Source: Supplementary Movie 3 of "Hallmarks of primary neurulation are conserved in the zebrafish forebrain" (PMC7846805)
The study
The authors image the anterior neural plate, the multi-layered tissue that gives rise to the forebrain and eyes, in zebrafish embryos between about the 2- and 10-somite stages (roughly 10-14 h after fertilization). They ask how this tissue changes shape, and how its cells behave, as the neural tube forms.

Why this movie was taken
It is a fate-mapping experiment in a living wild-type embryo. All cells express membrane-targeted Kaede, a photoconvertible fluorescent protein (green). Before filming, Kaede was photoconverted in the medial superficial cells of the anterior neural plate, the group the authors call the medial hingepoint; converted protein is shown in magenta. Single panel, confocal transverse view (20x objective); dorsal appears to be up, though this is not labelled. White arrows were added by the authors. The printed clock runs from 00:00 to 135:00, read here as minutes:seconds, with about 5 min between distinct frames. The scale bar length is not stated for the movie (50 µm in the matching figure). The exact starting stage is not given.

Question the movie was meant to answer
Where are the photoconverted medial cells found over time, relative to the surrounding tissue?

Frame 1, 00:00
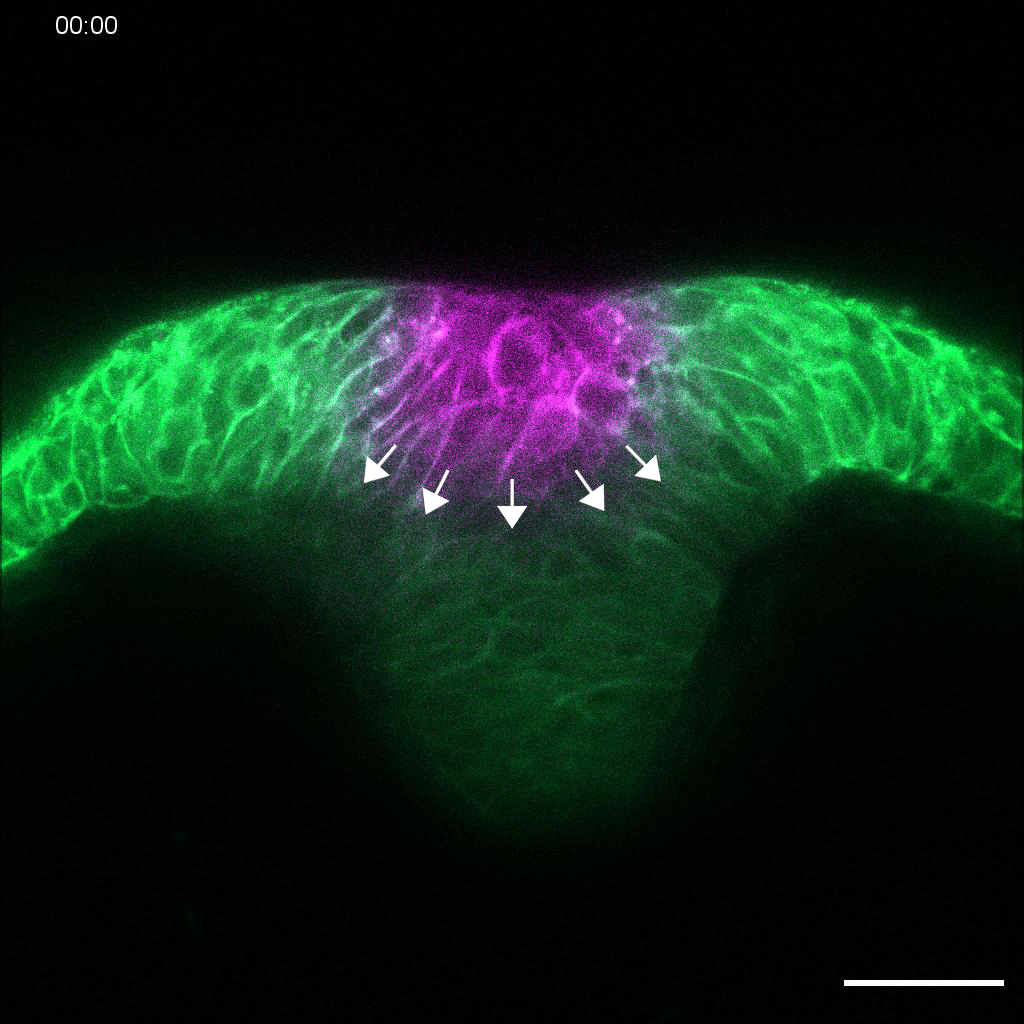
The zebrafish anterior neural plate is a multilayered tissue that narrows and folds to form the forebrain and eyes. In epithelia that bend around a hingepoint, midline cells typically constrict their apical ends and become wedge-shaped, while neighbouring cells converge from both sides. This experiment asks where the medial superficial cells go. Photoconversion of Kaede is irreversible, so the converted protein stays with the marked cells and reports their position, not a change in gene expression.

At the start, the converted group forms a broad block at the midline, reaching the surface and extending partway into the tissue. Below it lies a deep wedge of unconverted cells; their dimmer membranes partly reflect imaging depth. Cells at the group's edges carry both Kaede forms, so its boundary is graded rather than sharp. The surface dips slightly between two low shoulders, suggesting that bending is at most beginning. Many cells flanking the midline are elongated and tilted, with superficial ends toward the midline and deep ends pointing outward, a fan the authors' arrows follow. That arrangement fits cells focusing toward a medial hinge, but one frame cannot show movement or constriction. A large, rounded cell within the group may be preparing to divide, though without a chromatin marker this is a guess.

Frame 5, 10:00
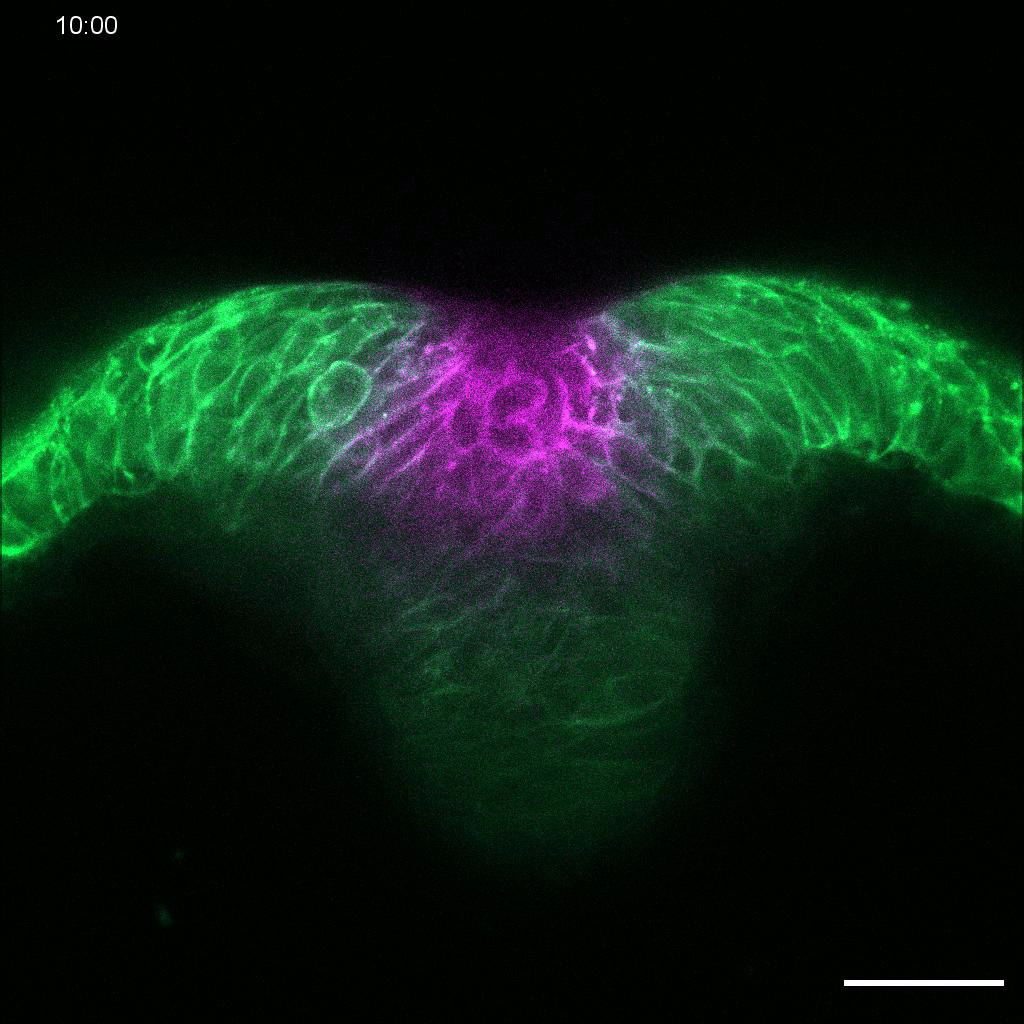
The neural plate is now folding at its midline: the shallow dip has become a clear groove, and the converted cells move inward with its floor. The shoulders on either side stay at nearly the same height while the floor drops, so the whole embryo has not simply sunk. The converted group also narrows at the surface and reaches deeper, while its flanking cells, slanting toward the midline, close in. This supports the hinge reading, probably through apical constriction of medial cells plus convergence from both sides, although neither actomyosin nor individual apical areas can be followed here. The deep unconverted wedge extends further down too, so the inward shift involves more than the surface layer.

A cell on one flank has become large and round, as cells do when entering mitosis. The rounded midline cell is replaced by nested, curved outlines, which could be a division or neighbouring cells moving into the plane.

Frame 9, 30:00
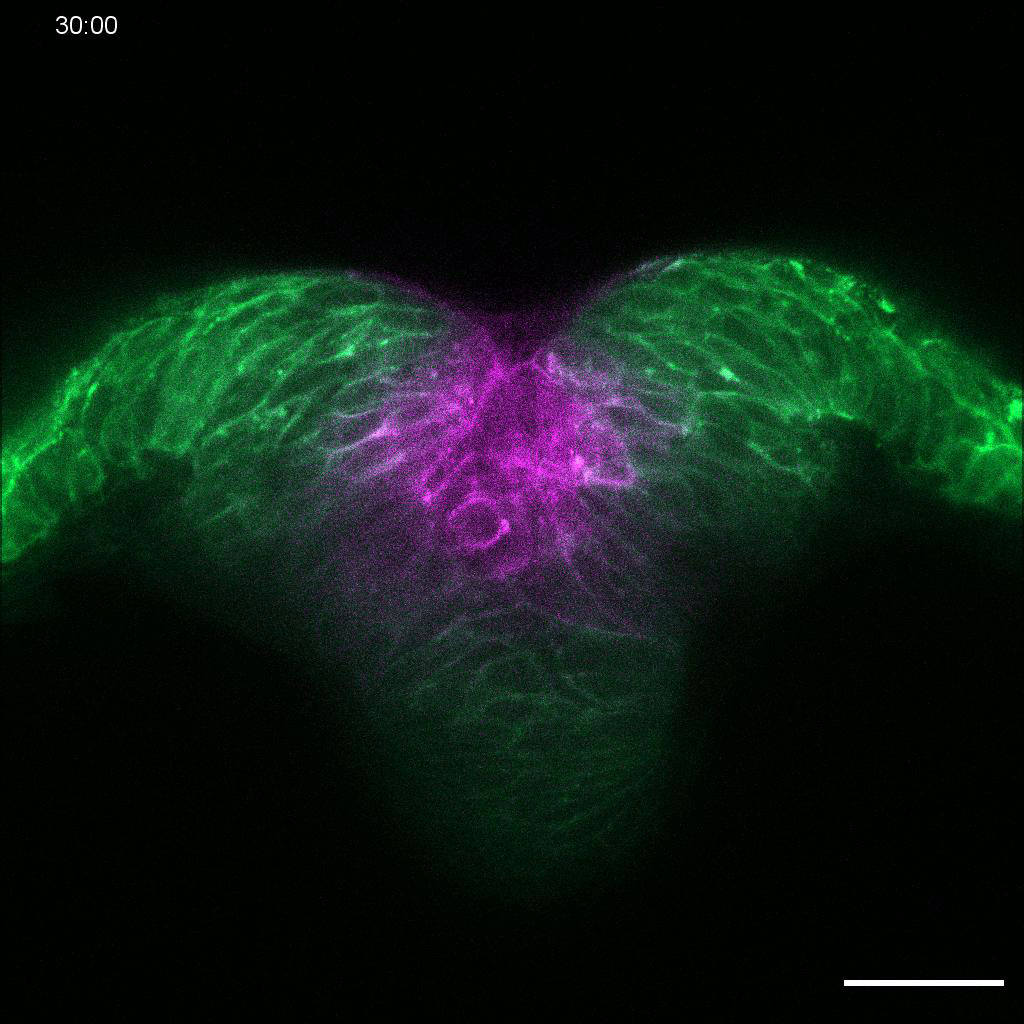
The neural plate has gone from a shallow groove to a steep V-shaped fold, and the converted cells have narrowed to a point at its base, with most of the change in the last ten minutes. The two shoulders rise slightly and close in while the floor drops. Flanking cells lie flatter and aim at the midline, and unconverted tissue now bulges over the converted group's edges. Medial cells with narrow surface ends and broad deep bodies fit apical constriction, though pushing by converging neighbours could also help force them inward.

Faint converted membranes fan down to a newly distinct arched boundary above the deep wedge, suggesting that medial cells elongate to span the plate. That wedge may be a separate tissue. A thin converted film over the groove is probably the enveloping layer, marked by the same light.

The rounded flank cell is gone, and a converted cell deep in the group is now round, possibly entering mitosis; no division is resolved.

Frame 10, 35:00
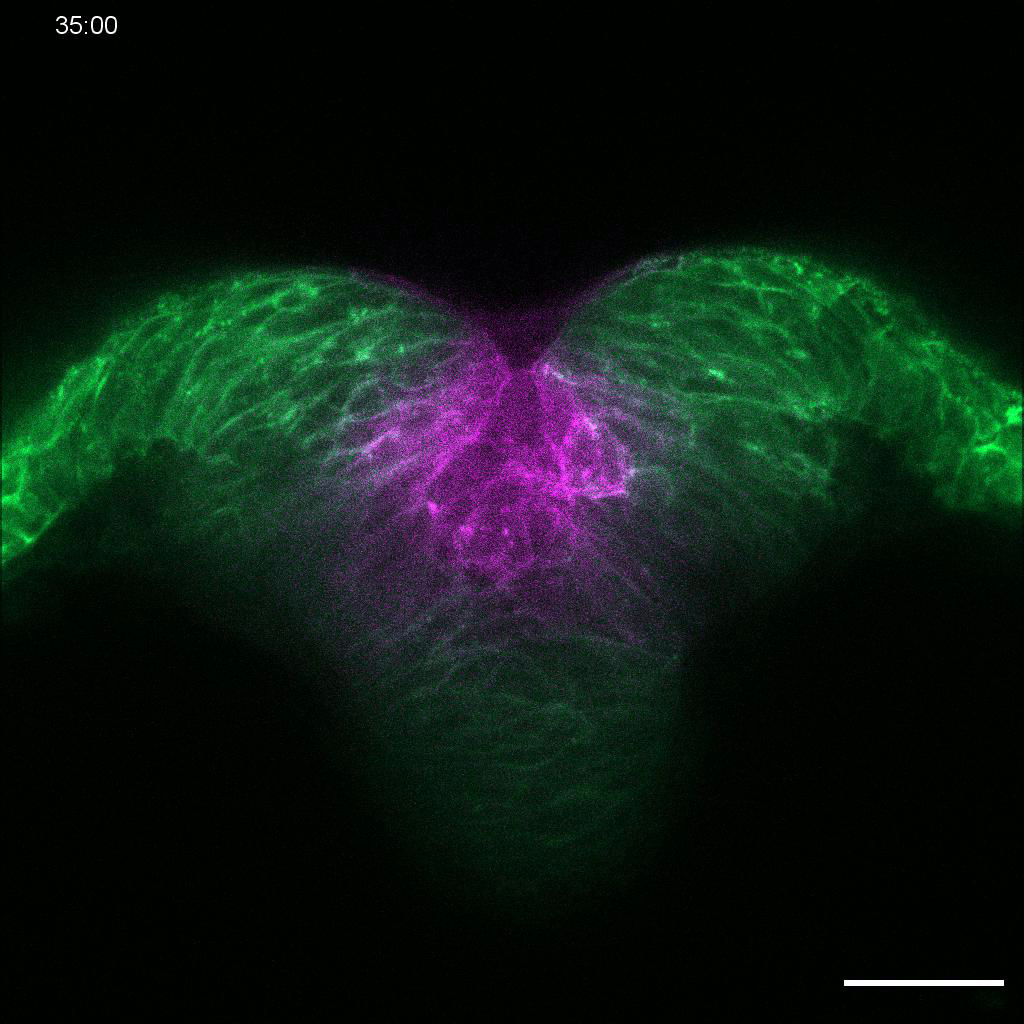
The neural plate keeps folding, but this interval brings only a modest deepening. The groove floor sinks a little further while the shoulders hold their height, so the medial cells are still moving inward relative to their neighbours. Just beneath the floor, converted membranes now outline a clear wedge, with a narrow surface end widening into the tissue. This strengthens the hinge reading, although the outline may enclose more than one cell, and shape alone cannot separate active apical constriction from squeezing by the converging flanks.

The deep edge of the converted group and the arched boundary below it also shift slightly inward. The medial tissue is therefore not simply being flattened against the layer beneath; both move together.

The round deep cell has lost its crisp ring, leaving irregular membranes and bright spots. It may have divided, changed shape or left the plane, and no daughter pair can be identified. Converted cells beside the wedge are also more sharply outlined, possibly because they moved into the optical section.

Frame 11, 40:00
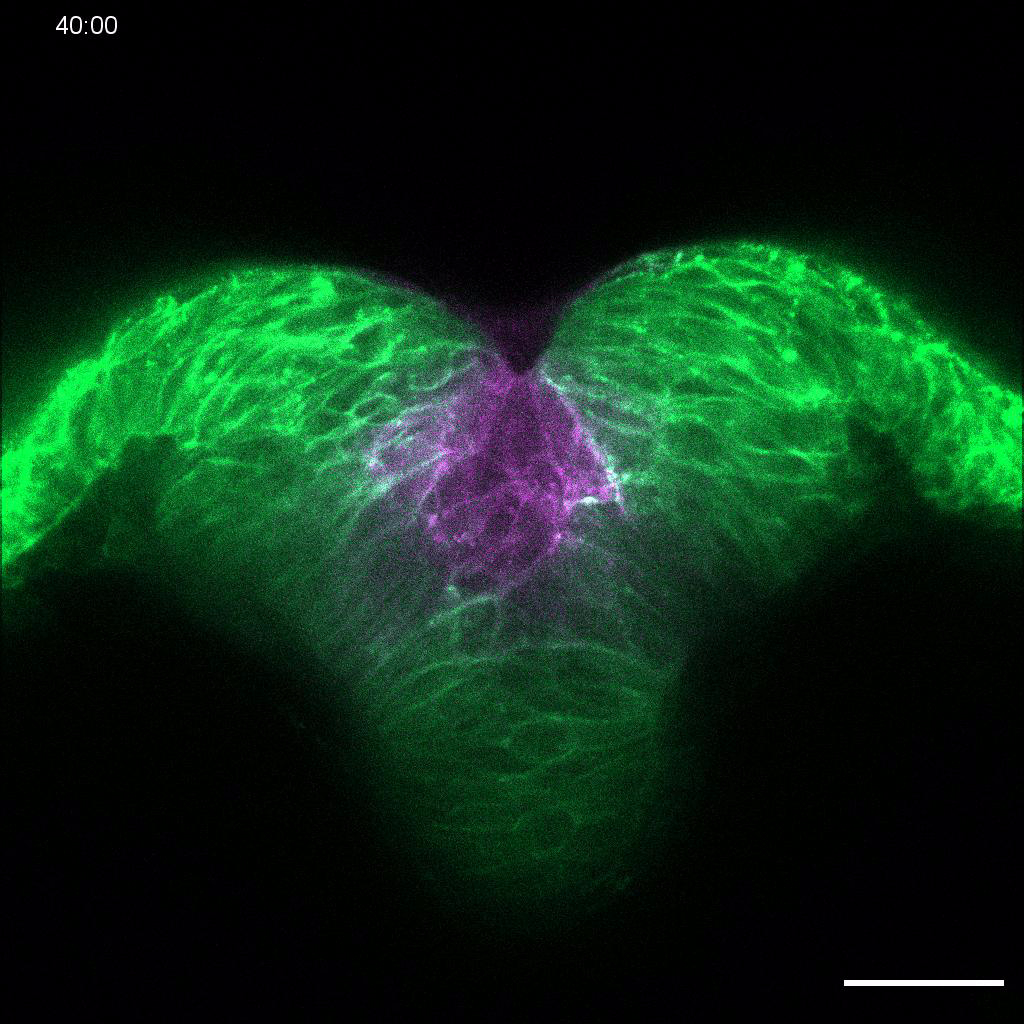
The neural plate goes on folding at nearly the pace of the previous interval: the groove deepens by about 3 µm, taking the scale bar as the figure's 50 µm, and each flank moves about 3 µm toward the midline. The floor sinks while the shoulders stay level or rise marginally, and the groove narrows as its walls steepen. The converted cells stay anchored at the groove base as a compact teardrop, narrow at the surface and broad below. The arched boundary under them moves inward as much as before, so the medial tissue is still sinking, though more slowly than between 20:00 and 30:00.

Unconverted Kaede brightens throughout while converted Kaede dims, too abruptly and evenly for protein turnover; the acquisition settings probably changed, so the smaller-looking converted group does not mean that cells were lost.

The brighter membranes show flanking cells still elongated and aimed at the groove. Beneath the arched boundary, cells lie crosswise, unlike the fan of cells above, supporting the earlier idea that the deep wedge is a distinct tissue. A few unconverted cells also lie between this boundary and the converted group, so the marked cells do not fill the midline's full depth.

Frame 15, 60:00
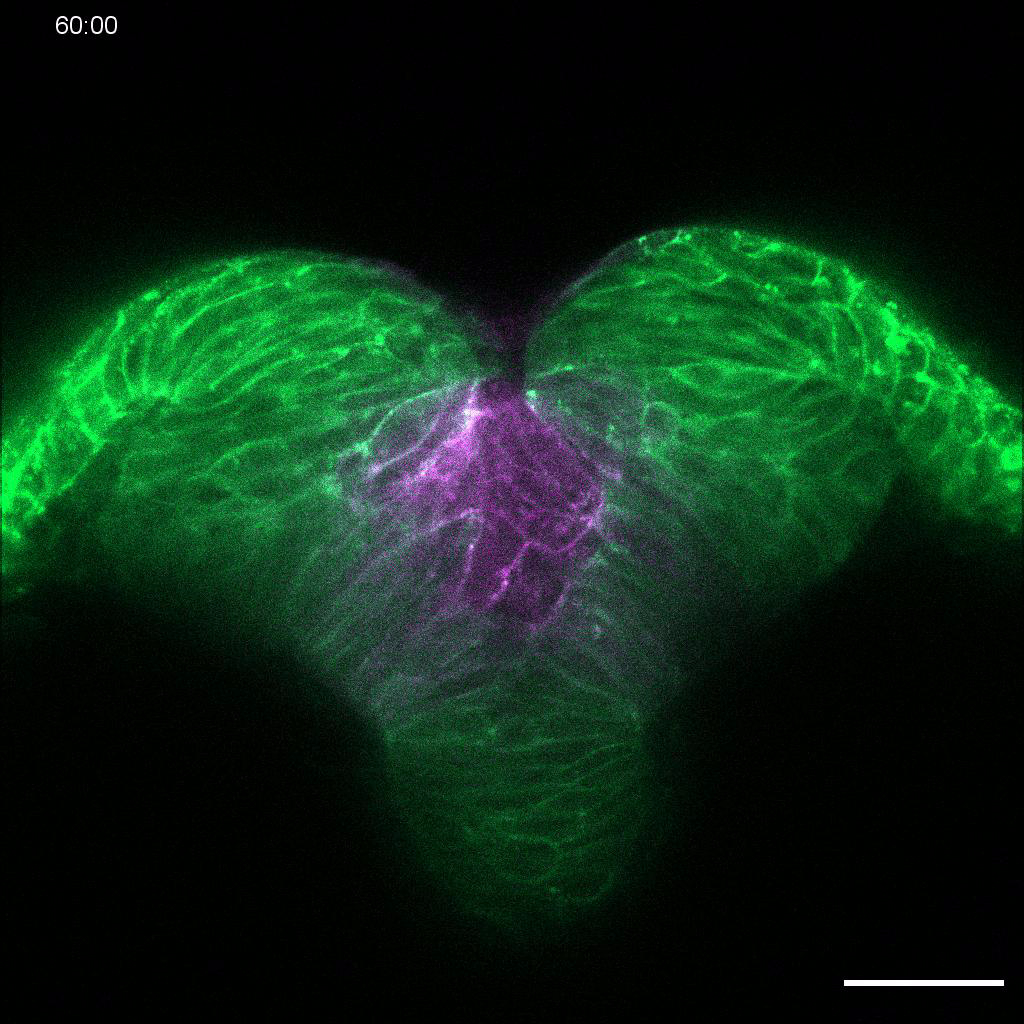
The neural plate deepens its groove and raises its folds together: over these twenty minutes the floor sinks about 6 µm and the shoulders rise 4-5 µm, so the groove goes from roughly 38 to 48 µm deep. Its walls come together, leaving a narrow slit at the base. Inward movement at the floor is slower than before 30:00 but has not stopped, and fold elevation and convergence now contribute nearly as much.

The converted cells stay beneath the slit with a narrow surface end, yet their deep edge extends further in, so the medial cells are probably elongating. Mixed-Kaede neighbours taper toward the groove like long teardrops, consistent with flanking cells being drawn to the midline. The deep wedge also narrows and its arched boundary moves inward, so convergence involves the underlying tissue too.

In each fold, elongated cells increasingly fan out from a focus near the lateral ectoderm, clearest on one side. In a companion movie from this study, emx3-labelled telencephalic fold cells narrow their basal ends at this place as the folds rise. The same basal narrowing could bend these folds, though here it is inferred from shape.

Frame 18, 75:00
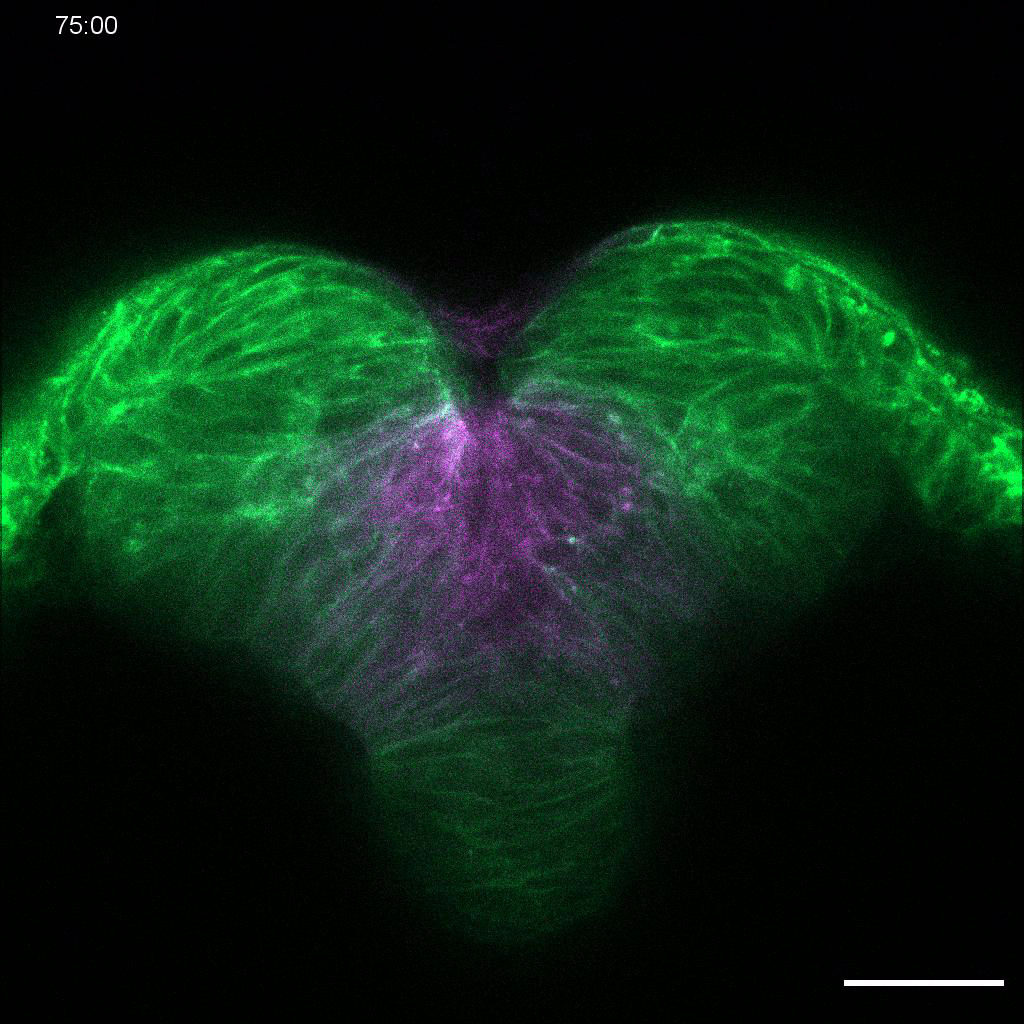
The medial cells now span more of the plate's depth, and the marked tissue becomes an elongated fan rather than a compact teardrop. Fine converted and mixed-Kaede membranes converge on the groove floor and spread toward the arched boundary, while the polygonal outlines deep in the group gradually disappear. In an earlier study, photoconverted core cells of the zebrafish eye field kept their apical ends at the midline while elongating between deeper cells to reach the basal lamina (PMC3898423). The same behaviour would explain a fan that deepens while its surface end stays at the groove base, though a shift in optical plane may contribute.

The groove floor sinks modestly and the shoulders rise slightly, but the slit between the fold walls narrows no further. A converted film now bridges the groove above an open space, supporting its identity as enveloping layer rather than neural tissue.

Cells divide in both flanks while the plate folds. On one side a large oval cell at 65:00 is replaced by two smaller touching spheres at 70:00, in line with its long axis; on the other, a large rounded cell at 70:00 gives way to two adjacent outlines at 75:00, less clearly. The lateral fans persist with little further change.

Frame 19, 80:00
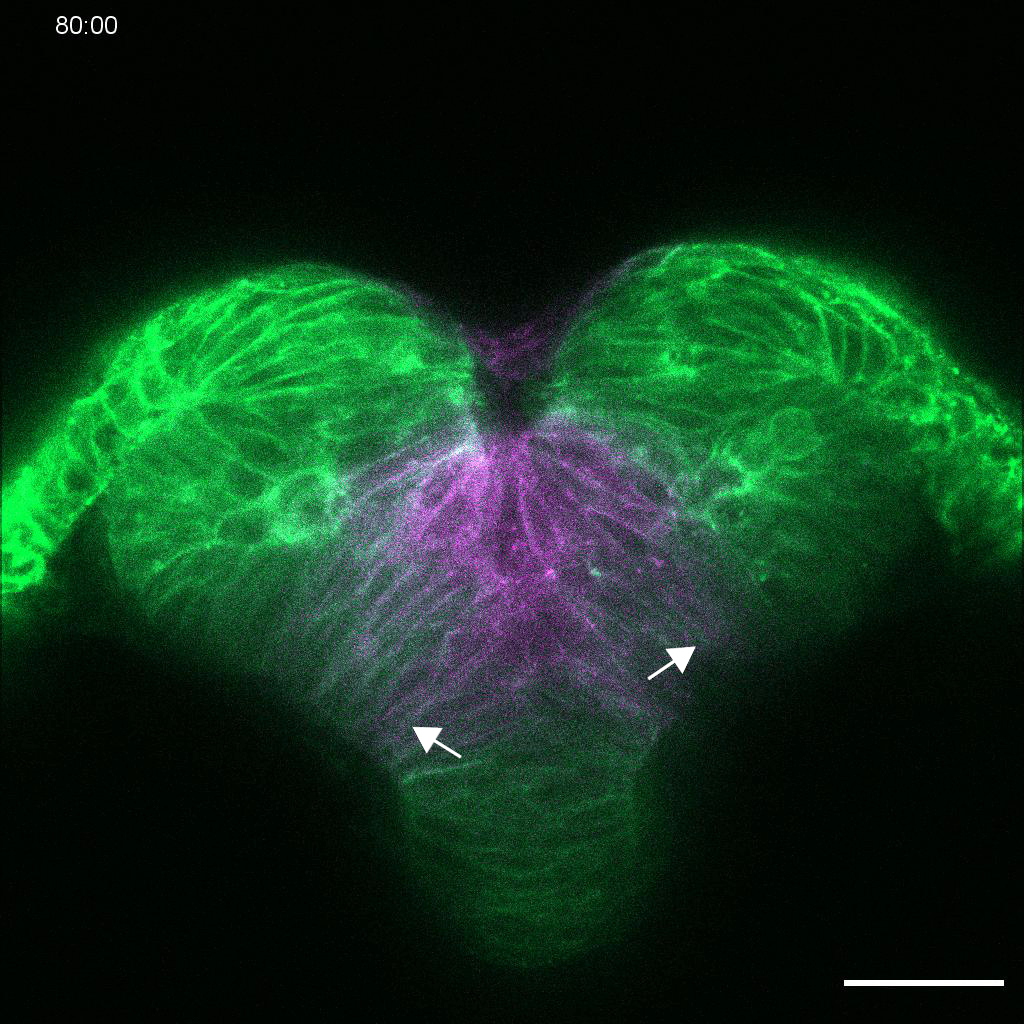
The neural plate holds its fold in this interval, with little change that can be called biological. Groove floor, folds and deep boundary all jump inward together by some 6-9 µm while overall brightness and background rise, so the embryo was probably repositioned and imaged with new settings. The remaining deepening, 2-3 µm, is no more than the earlier pace. The converted film still bridges the gap.

The medial cells keep their hinge-like arrangement. Slender converted outlines taper to the groove floor, while paler membranes, many carrying both Kaede forms, fan deep and outward on both sides to the points the authors' arrows mark. The marked cells' deep ends therefore probably splay beneath the flanks, which fits the authors' reading that these cells join the deep layer of the eye field, although migration of whole cells cannot be excluded. Sharper outlines and rounded profiles within the group may simply reflect a slightly different optical section.

The fold cells converge clearly on a focus beneath chunkier ectoderm cells, as expected if their basal ends are narrow. A large round cell beside the converted group, and another in the opposite flank, may be entering mitosis.

